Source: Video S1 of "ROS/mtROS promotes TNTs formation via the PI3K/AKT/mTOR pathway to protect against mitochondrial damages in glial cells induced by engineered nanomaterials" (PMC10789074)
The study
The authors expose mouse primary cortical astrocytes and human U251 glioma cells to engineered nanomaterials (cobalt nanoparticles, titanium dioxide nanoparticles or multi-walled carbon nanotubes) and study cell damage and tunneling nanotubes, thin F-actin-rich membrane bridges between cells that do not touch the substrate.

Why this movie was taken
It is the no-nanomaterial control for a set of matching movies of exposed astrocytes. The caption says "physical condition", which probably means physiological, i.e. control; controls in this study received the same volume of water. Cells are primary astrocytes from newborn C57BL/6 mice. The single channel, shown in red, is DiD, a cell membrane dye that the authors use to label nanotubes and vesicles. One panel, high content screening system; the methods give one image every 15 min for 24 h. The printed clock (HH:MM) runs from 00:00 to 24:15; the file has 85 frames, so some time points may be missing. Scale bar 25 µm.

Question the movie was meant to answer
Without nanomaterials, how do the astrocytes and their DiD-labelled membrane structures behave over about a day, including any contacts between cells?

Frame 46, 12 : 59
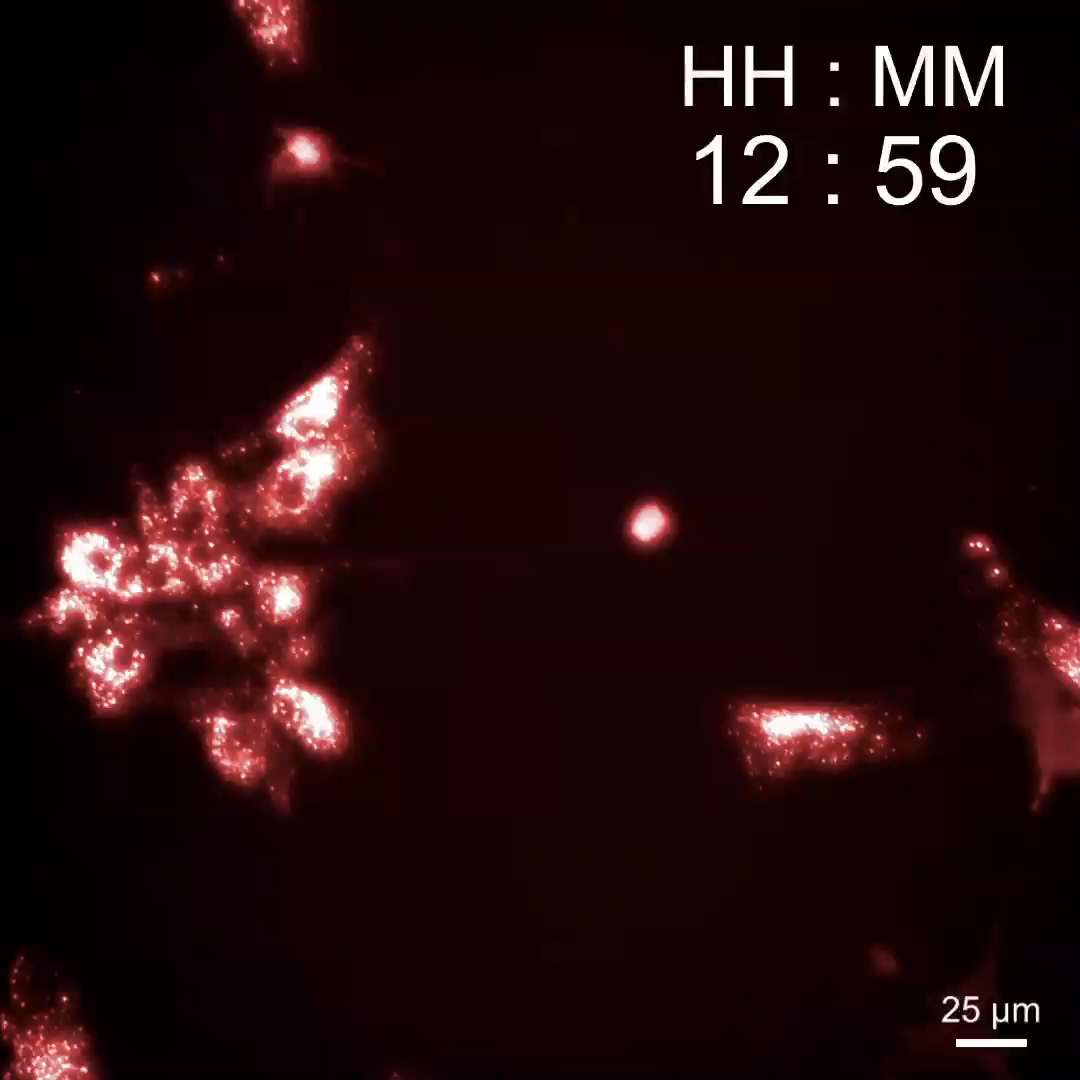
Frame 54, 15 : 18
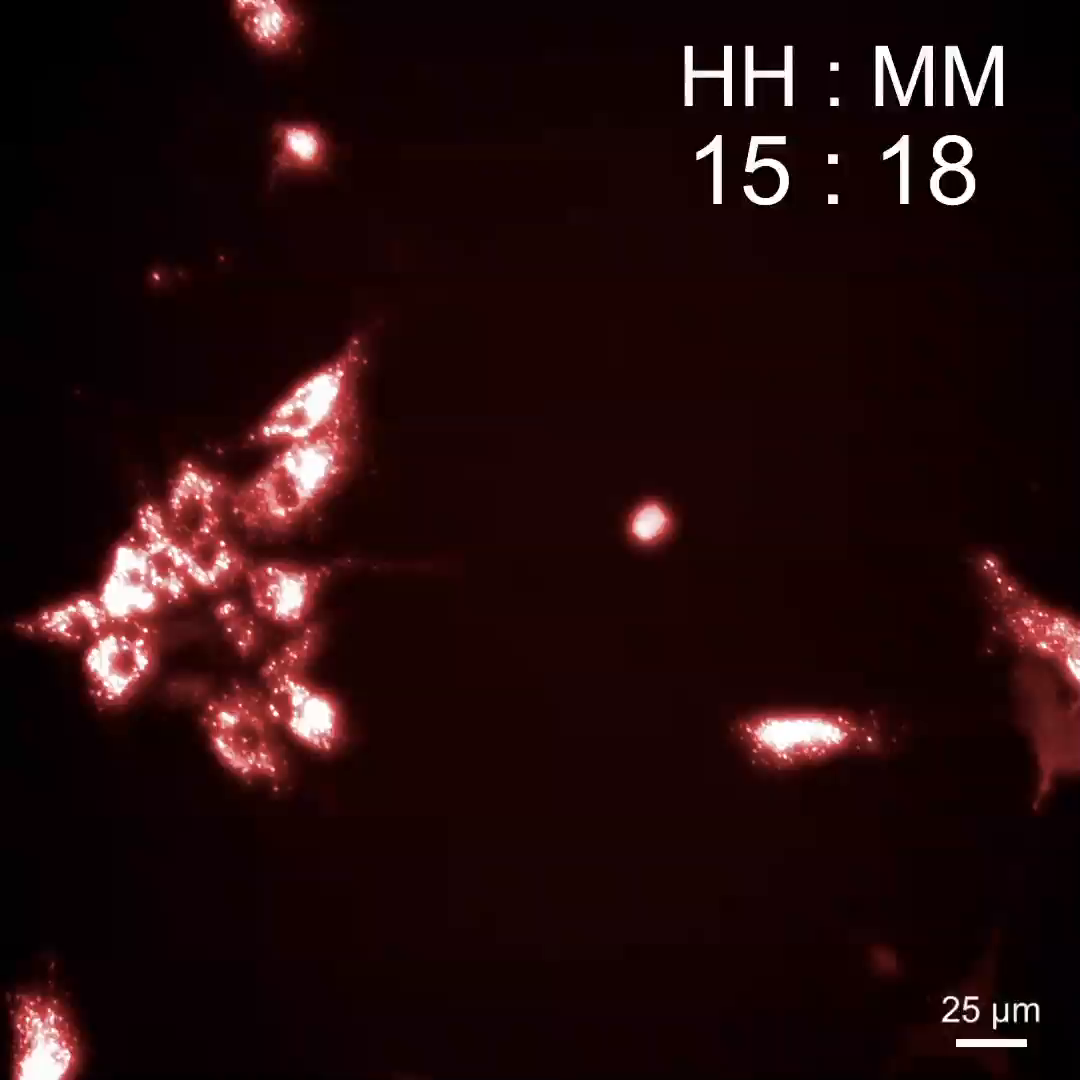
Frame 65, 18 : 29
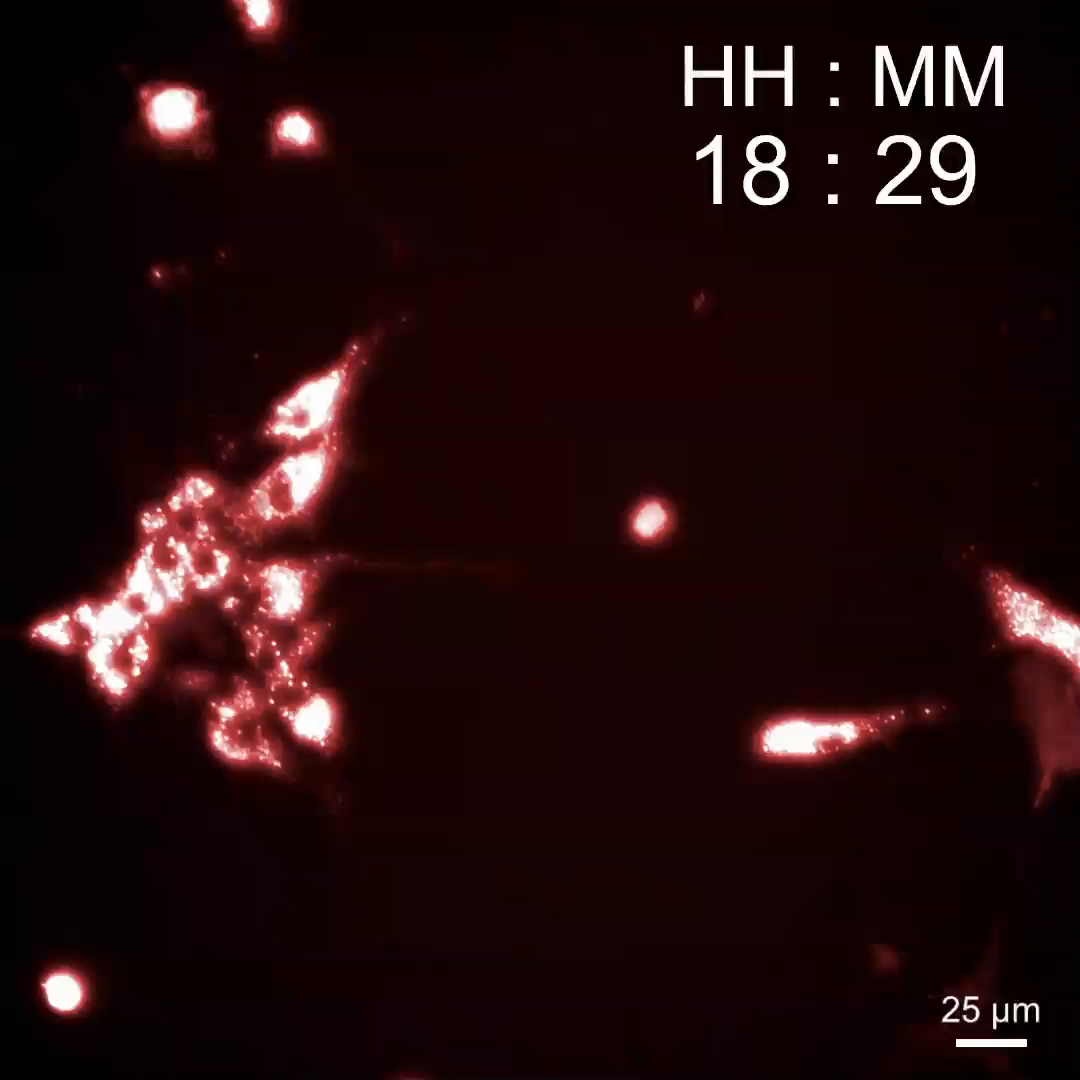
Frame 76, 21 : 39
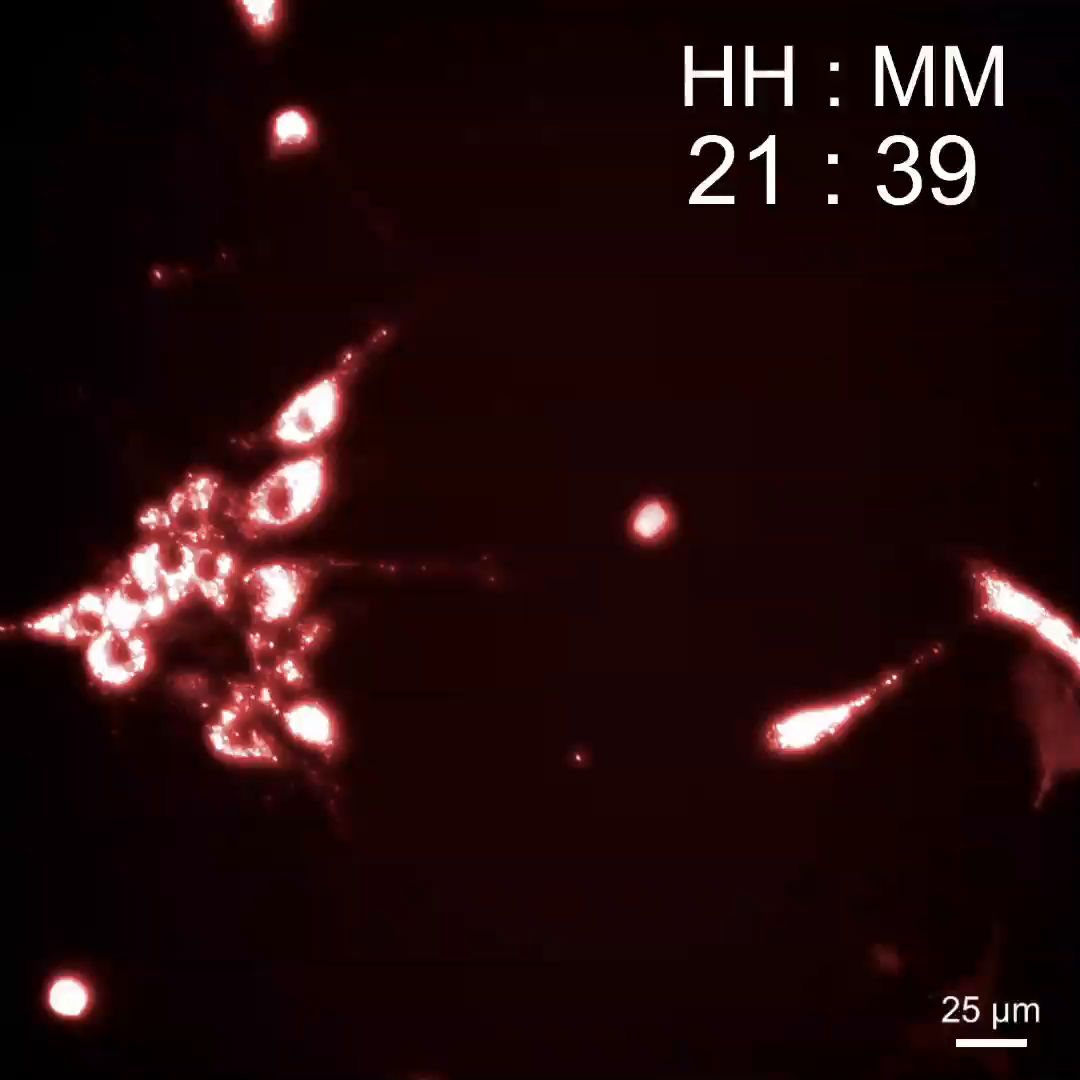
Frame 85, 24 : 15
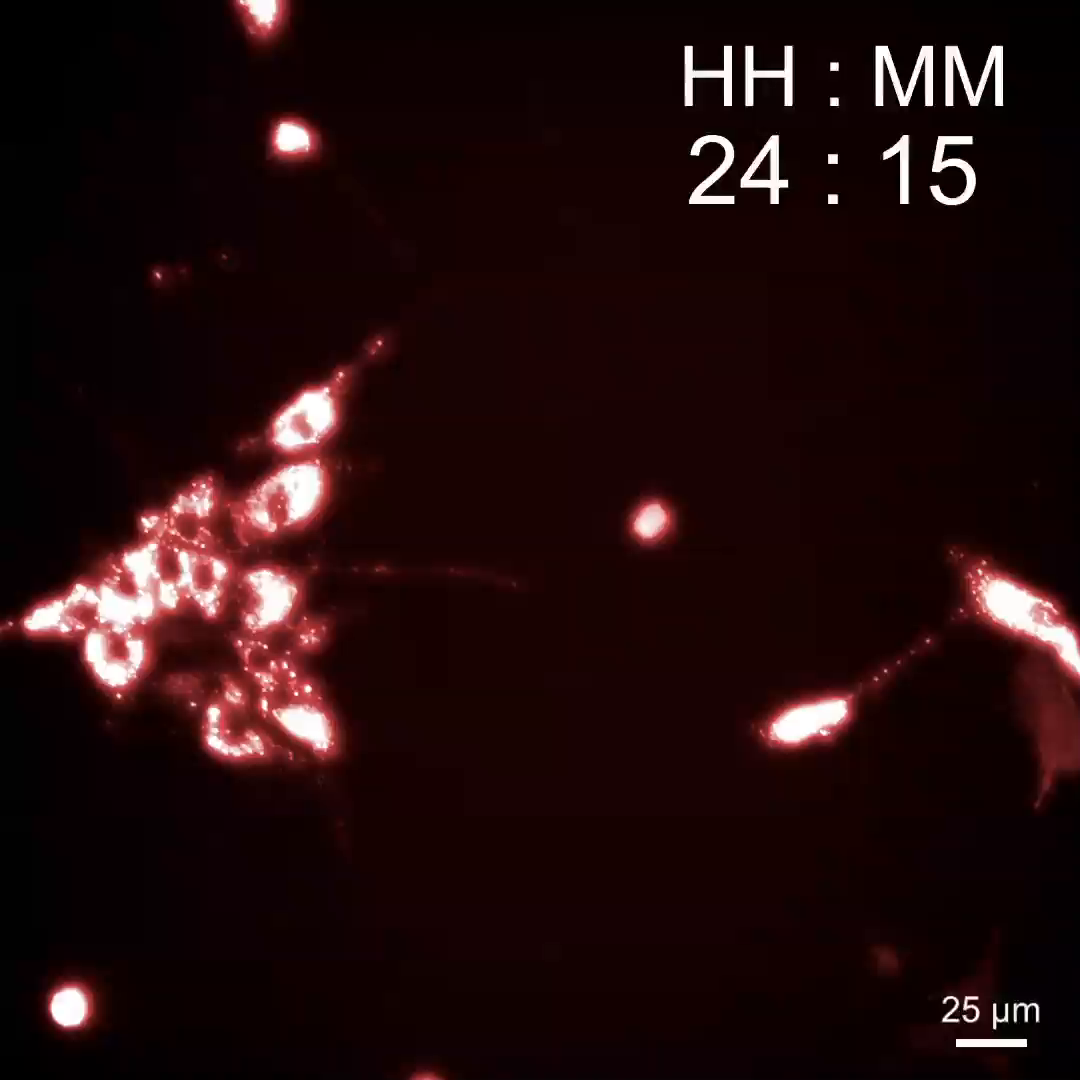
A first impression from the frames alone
A link appears in DiD only as vesicles load it, so the nanotube seen in DiD may be late filling of an existing strand. Seen: isolated DiD puncta lie in the gap from about 16:10, ahead of the tapered process. They then line up into a beaded row that never quite spans the gap. The notes' comparison with the paper's MitoTracker movie finds a continuous strand there from about 16:10. Inference: once surface DiD has been internalised, DiD reports cargo in a strand, not the strand itself. The apparent time, length and number of nanotubes would then depend on vesicle traffic, which nanomaterials could change without changing nanotube number.

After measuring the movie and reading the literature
Vesicles light up an existing cell bridge late
In one of four measured links between or from mouse astrocytes, a thin strand was already visible in a companion dye about six hours before the membrane dye clearly showed it; bright dye spots did arrive late, but the earlier absence is no more than the membrane dye's detection limit would give.

The test that matters most went against the strong reading. A free process in the same two movies shows how much DiD to expect for a given MitoTracker signal. On that scale the strand in the gap should give only 3-8 DiD units during most of its invisible period; 1-5 were measured, and empty lines give up to 5. DiD could simply have been too weak to show it.

What is seen, in one gap: two astrocytes begin in contact or nearly so. The left cell withdraws, and a thin link remains. The paper's MitoTracker movie shows the same field on the same clock. In it the strand stands above displaced-line nulls from frames 44-50 (12:25-14:09), though early continuity has weak points. DiD is clearly above null only at about frame 72 (20:30), an apparent lag of some 6 h. Isolated puncta at 16:10 are real and lie on MitoTracker-positive structure. From frame 76 DiD on the strand is mostly two to three times the scaled expectation, so bright puncta do add signal late; at frame 85 the excess is smaller, and at frame 72 there is none. The first reader's statement that the row never spans is not confirmed, since a faint shaft is present from frame 76, glare allowing.

Is surface DiD lost into vesicles? Puncta form as diffuse DiD falls, and a nearby body keeps its diffuse DiD, which argues against bleaching alone. But MitoTracker also falls steeply in the same lamella, and the ratio of the dyes does not drop steadily over frames 11-32. Endocytosis, travel within the strand, and nanotube identity are untested. A membrane-targeted protein with an F-actin label would be needed.

The delay is not general: 1 of 4 measured links. The free process appears in both dyes at similar tip positions. The cobalt strand only dips in DiD at frames 24-28. The titanium dioxide bridge reverses the order, with DiD lasting longer. The carbon nanotube pair could not be opened within the limit.

The paper already reports contacting astrocytes drawing out tethers with vesicles inside, and boxes this gap in Fig 3A and 3B. It does not describe the timing difference. Its nanotube counts come from U251 cells on a confocal, so they are not undermined here. The nearest outside statement concerns WGA, which can pass from surface to interior label with time. The finding is best kept as a modest caution about comparing link onset between dyes of unequal sensitivity.

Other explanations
1. The reader's version: DiD lost from the surface reports cargo only, so the strand is invisible until loaded (about 20%). For: diffuse DiD in the lamella falls from 66 units (frame 9) to about -5 (frame 40) while MitoTracker keeps 13; a neighbouring body keeps diffuse DiD (122 at frame 24, 98 at frame 85), so bleaching alone is not enough. Against: MitoTracker falls strongly too (110 to 13), and the DiD/MitoTracker ratio, 0.60 at frame 9, then fluctuates at 0.29-0.73 over frames 11-32 with no steady fall; strand DiD is at the level scaling predicts until frame 72.
2. The strand grows across when DiD appears (about 5%): against, earlier contact and MitoTracker signal.
3. Different structures, debris or dye aggregates (about 10%): against, positions coincide.
4. General rule that DiD lags: not supported, 1 of 4 measured links. Free process tip 383 px in DiD and 399 in MitoTracker at frame 40, 499 and 501 at frame 58, although the automatic tips differ by up to 33 px at frame 37. TiO2 bridge: at frame 80 DiD is >=174 while MitoTracker is <=8 over most of it; saturation and particles may inflate this.

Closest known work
PMC10789074 (source, opened): same gap, dislodgement and vesicles in tethers; two-dye timing not reported. PMC11035862 (opened), nearest outside paper: WGA staining can shift from plasma membrane to intracellular label after membrane recycling, depending on dose and time; WGA marks nanotubes and vesicles. Same principle; different dye and cells, no onset comparison. PMC5699187 (opened in part): lipophilic dyes including DiD can mislead in vesicle-uptake tests; not nanotubes. PMC13237313 (abstract only): nanotubes by protrusion or dislodgement. What is left as new is only the measured two-dye delay in one gap, largely explained by sensitivity.

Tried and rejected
Minimum-cost path with fixed anchors wandered into the neighbour and its DiD threshold (266) was set by saturated bodies; replaced by hand-keyed lines with displaced nulls. Moving-cell ROIs were used only for the static body. Automatic lamella-edge positions were erratic; profile values were used. Process tips after frame 61 failed. The CoNP DiD break seen by eye at frames 28-52 shrank, when measured, to stretches of 5-16 px below 10 units at frames 24-28. My first draft treated the DiD absence as evidence for dye redistribution; the sensitivity test went against that and the probability was cut from 0.5 to 0.2. The step to biased nanotube counts was rejected for Fig 3F. A second CoNP gap and an upper control strand were viewed but not measured.

